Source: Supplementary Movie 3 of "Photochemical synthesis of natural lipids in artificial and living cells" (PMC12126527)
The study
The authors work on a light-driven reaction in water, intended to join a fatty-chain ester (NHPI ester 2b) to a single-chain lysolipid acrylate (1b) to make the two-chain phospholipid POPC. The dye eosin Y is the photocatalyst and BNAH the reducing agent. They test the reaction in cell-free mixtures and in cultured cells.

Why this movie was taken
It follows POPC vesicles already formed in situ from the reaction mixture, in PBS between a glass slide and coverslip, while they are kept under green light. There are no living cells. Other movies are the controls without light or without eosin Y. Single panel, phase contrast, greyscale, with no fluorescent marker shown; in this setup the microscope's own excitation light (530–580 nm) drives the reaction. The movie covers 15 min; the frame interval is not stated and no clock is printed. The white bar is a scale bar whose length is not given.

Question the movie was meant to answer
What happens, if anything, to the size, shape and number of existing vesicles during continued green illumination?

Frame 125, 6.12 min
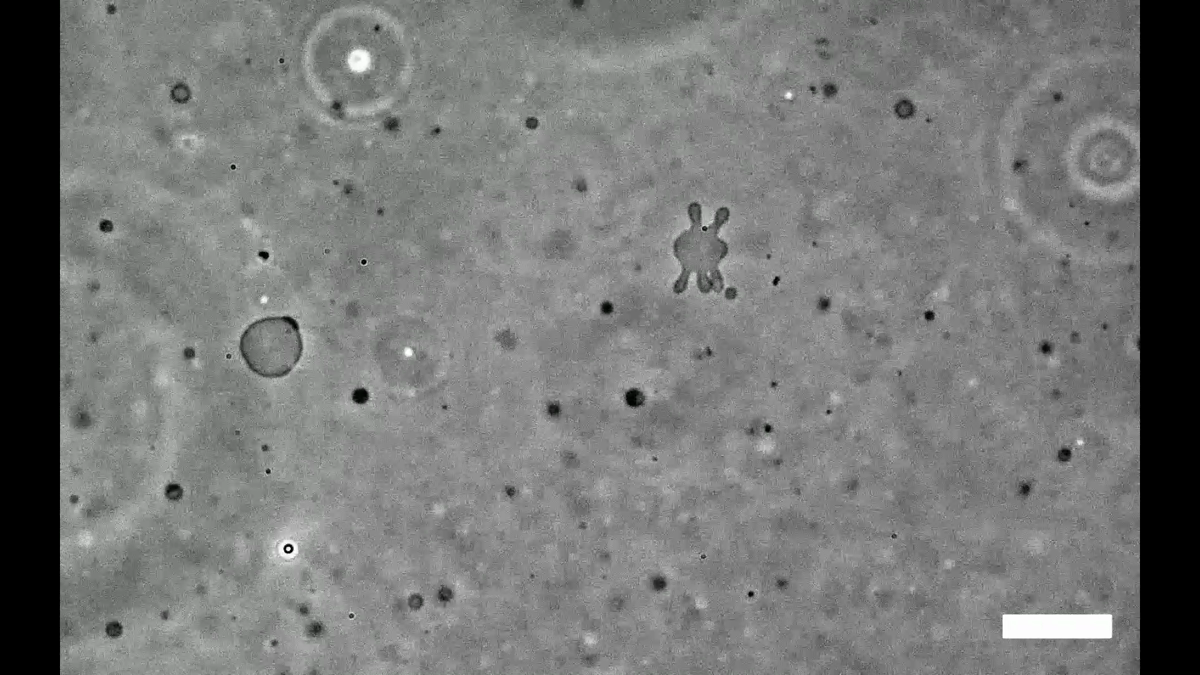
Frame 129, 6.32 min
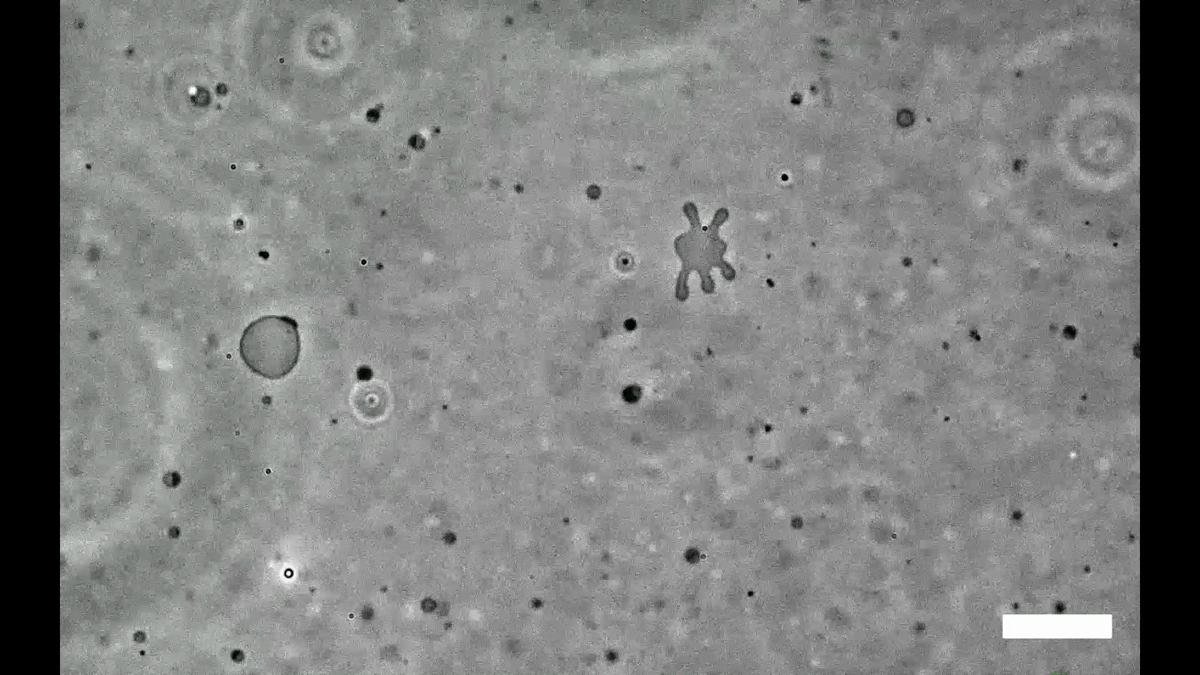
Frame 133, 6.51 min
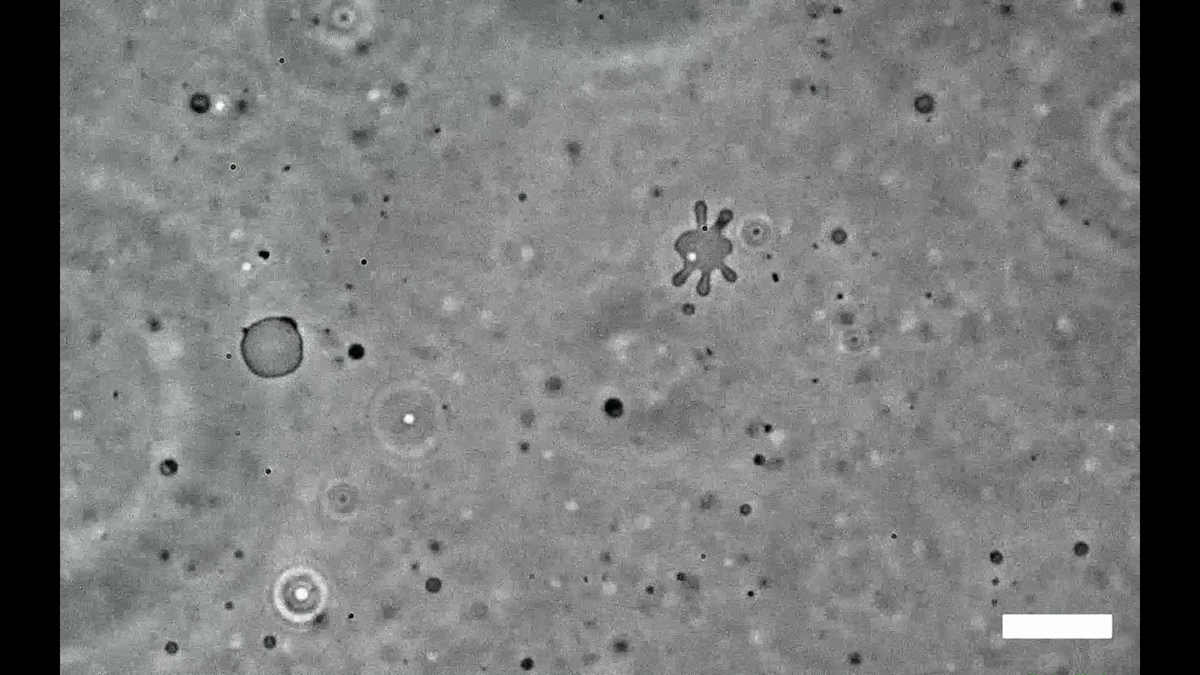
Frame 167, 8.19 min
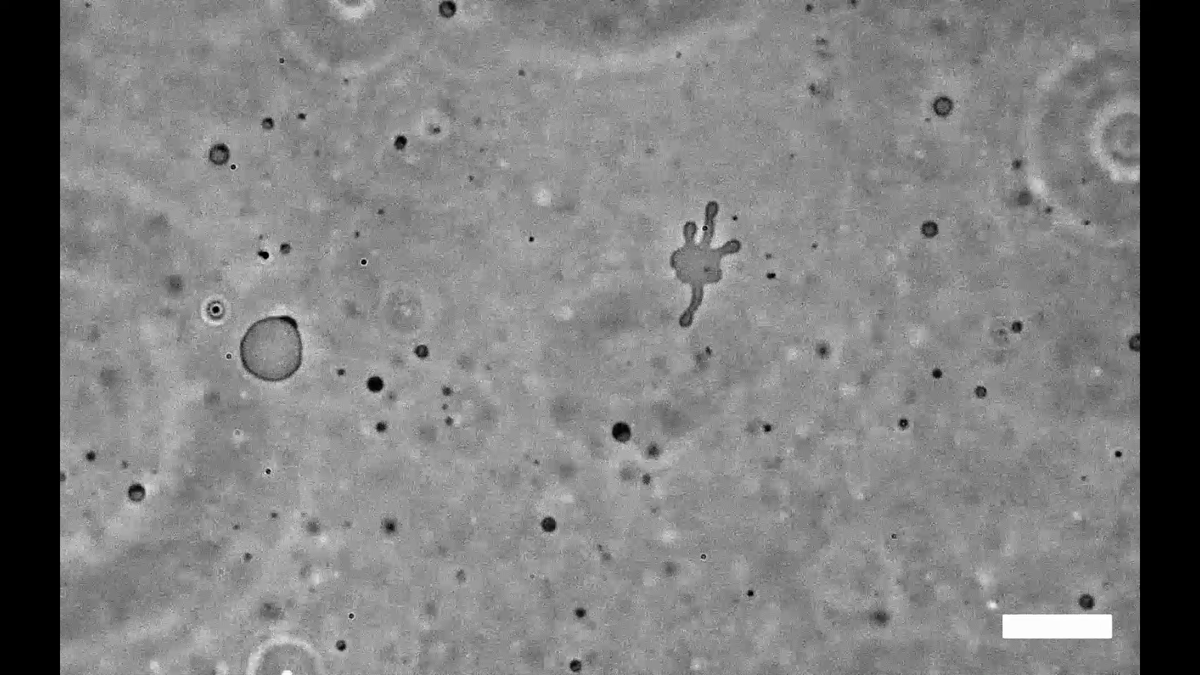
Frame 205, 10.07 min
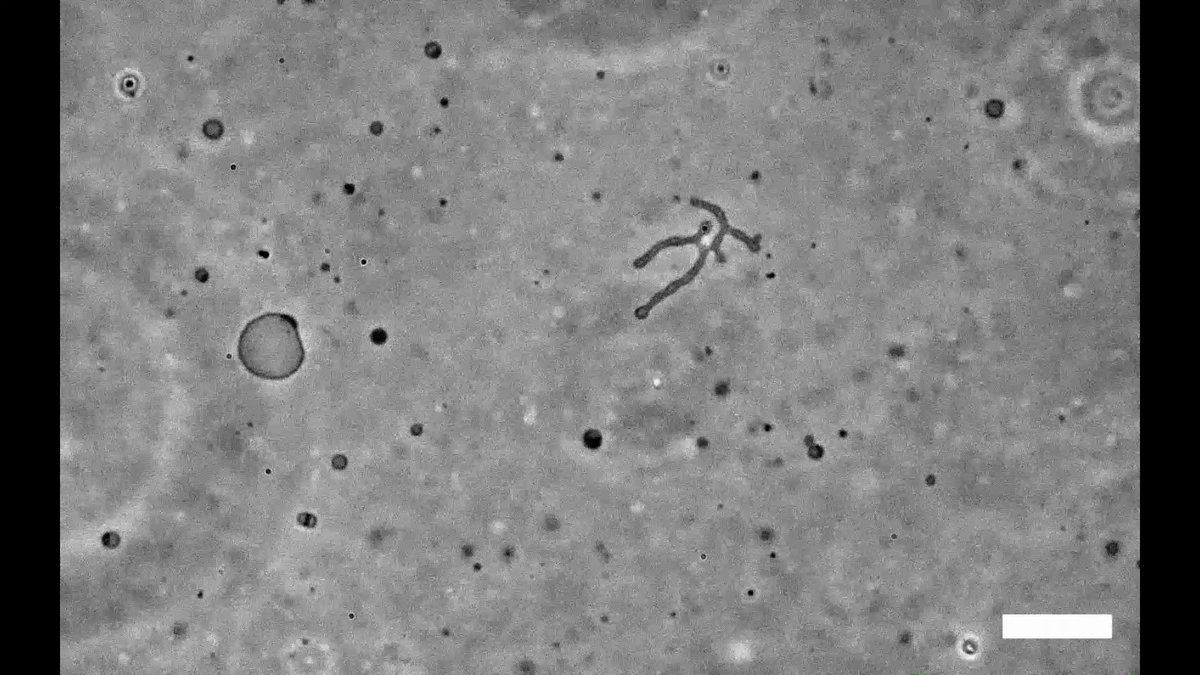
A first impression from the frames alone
The broad core converts into tubes within one frame interval, after eight minutes of reversible fingering. Frames: the body with fingers is present at 8.24 min, is replaced by joined tubes at 8.29 min, and does not re-form later. The projected area is about the same before and after. Knowledge: starfish-like vesicles with a flat core and cylindrical arms exist in polymer systems (PMC10276845, cited in the notes). Inference: a sudden one-way switch after many reversible changes looks like an instability, a threshold in area-to-volume ratio or preferred curvature, and not steady elongation. It is a single event, so a threshold is only a proposal.

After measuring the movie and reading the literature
Flat starfish vesicle snaps into branched tubes
One flat lipid bag, after slowly passing membrane from its centre into finger-like arms for eight minutes, lost that centre within about 3 to 6 seconds and became branched tubes; in a sister movie a similar switch happened seven times and was undone every time.

Only one such event was seen, its cause was not tested, and the nearest comparison speaks against calling it one-way.

In Movie 3 a vesicle begins as a broad flat body with two fingers. Over eight minutes fingers appear, merge and lengthen. The broad core is visible in all 168 frames up to 8.24 min. In the next frame only a small hub remains, and one frame later there is a branched tube network. The largest circle inside the outline goes from about 20 to 10 to 7 pixels. Unchanged neighbours and ordinary whole-frame differences exclude a splice, drift or focus jump, and the longer in-focus arms speak against tilting. The core is absent in every later frame to 287, after which focus is lost. My automatic masks failed in many early frames, so the claim that the core never vanished earlier rests on inspection of every frame.

Two parts of the first reading change. First, the preceding minutes have a direction: the core radius falls from 24 to 20 pixels and the outline lengthens while projected area hardly changes. Fingers are reversible; the drain of the core is not. Second, a one-way switch is not general. In Movie 1 a smaller vesicle lineage under green light leaves the round shape for a rod or three-armed tube seven times, and returns seven times (also 17, 18, 22). These vesicles are not fingered starfish, so the comparison is near but not exact.

Flat projected area was offered as support, but a slab and a tube with the same outline carry different amounts of membrane. Simple geometry allows membrane area to be conserved for edge blur near 2 pixels, and implies volume loss unless the core is thinner than the arms. Neither blur nor thickness was measured.

The most economical account is a jump between competing shapes of a floppy vesicle after slow drift. Whether new lipid, leaflet asymmetry or water loss drives the drift is untested. The movie without green light has no comparable vesicle, and purified POPC also forms tubes on hydration.

The paper mentions tubulation and pictures a disc and a three-armed shape in Fig. 3i, but does not describe or measure this switch in what I read. Flat-cored starfish are known in polymer vesicles, and disc and starfish states in theory. What remains new is one live record of the transition.

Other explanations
1) Loss of contents or transient pore (about 12%): FOR, the thick-core model implies volume loss and there is no return here; AGAINST, nothing seen expelled, and Movie 1 flips reverse. 2) Release of a core weakly stuck to the glass, or contact with a particle (about 10%): FOR, specks lie at its edge and glass could flatten the core; AGAINST, no collision seen in frames 167-169; adhesion not testable. 3) Continued elongation without a jump (about 6%): FOR, the core was already shrinking; AGAINST, core seen in every frame to 168, reduced to a hub in 169. 4) Tilt or rotation (about 3%): AGAINST, skeleton grows by nearly half with arms in focus and recognisable; in Movie 1 the rod (major axis about 85 px) is about twice the disc width, so not an edge-on disc. 5) Splice, drift or focus artefact (<2%): AGAINST, checks. Remaining about 2%: other. Light dependence is untested under every rival.

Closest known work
Nearest opened: PMC10276845, starfish polymersomes with flat core and cylindrical arms; same geometry, but polymer, nanoscale, quenched states, arms set by salt; no live core-to-tube switch in the passages read. PMC13108887 (opened): area-difference elasticity model giving discocytes and 3-, 4- and 6-armed starfish as separate steady states, with metastable trapping; theory, no kinetics of this switch. PMC6336860 (opened): giant vesicles growing and budding through in situ phospholipid synthesis; no starfish in the passages returned. Abstract only, not opened: PMC9961397 and PMC4394477, PMC6096984, PMC8785185 and PMC12550850. Left as new: one live record of slow core loss followed by a fast loss of the flat core in a phospholipid starfish. Older lipid-vesicle starfish literature is recalled, not found here, and may already contain it.

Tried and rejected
First tracker locked onto debris. Second leaked into the pale core and gave false low radii. Unselected closing rerun gave 13 false low pre-switch values and bridged tubes afterwards. Area peaks at frames about 177-190 and 237-245 are merged debris or background. Integrated darkness rises about 45% at the switch, which would read as a volume gain, opposite to the thick-core model; not used because phase contrast is nonlinear. Earlier count of about five switches in Movie 1 replaced by 7 excursions after viewing all frames 140-259; frames 181 and 190 are crowded and less certain, and most are by eye (only frames 192-194 give clean isolated masks of a round and return change). Vesicle identity in Movie 1 across its split near frames 163-168 is assumed from position.

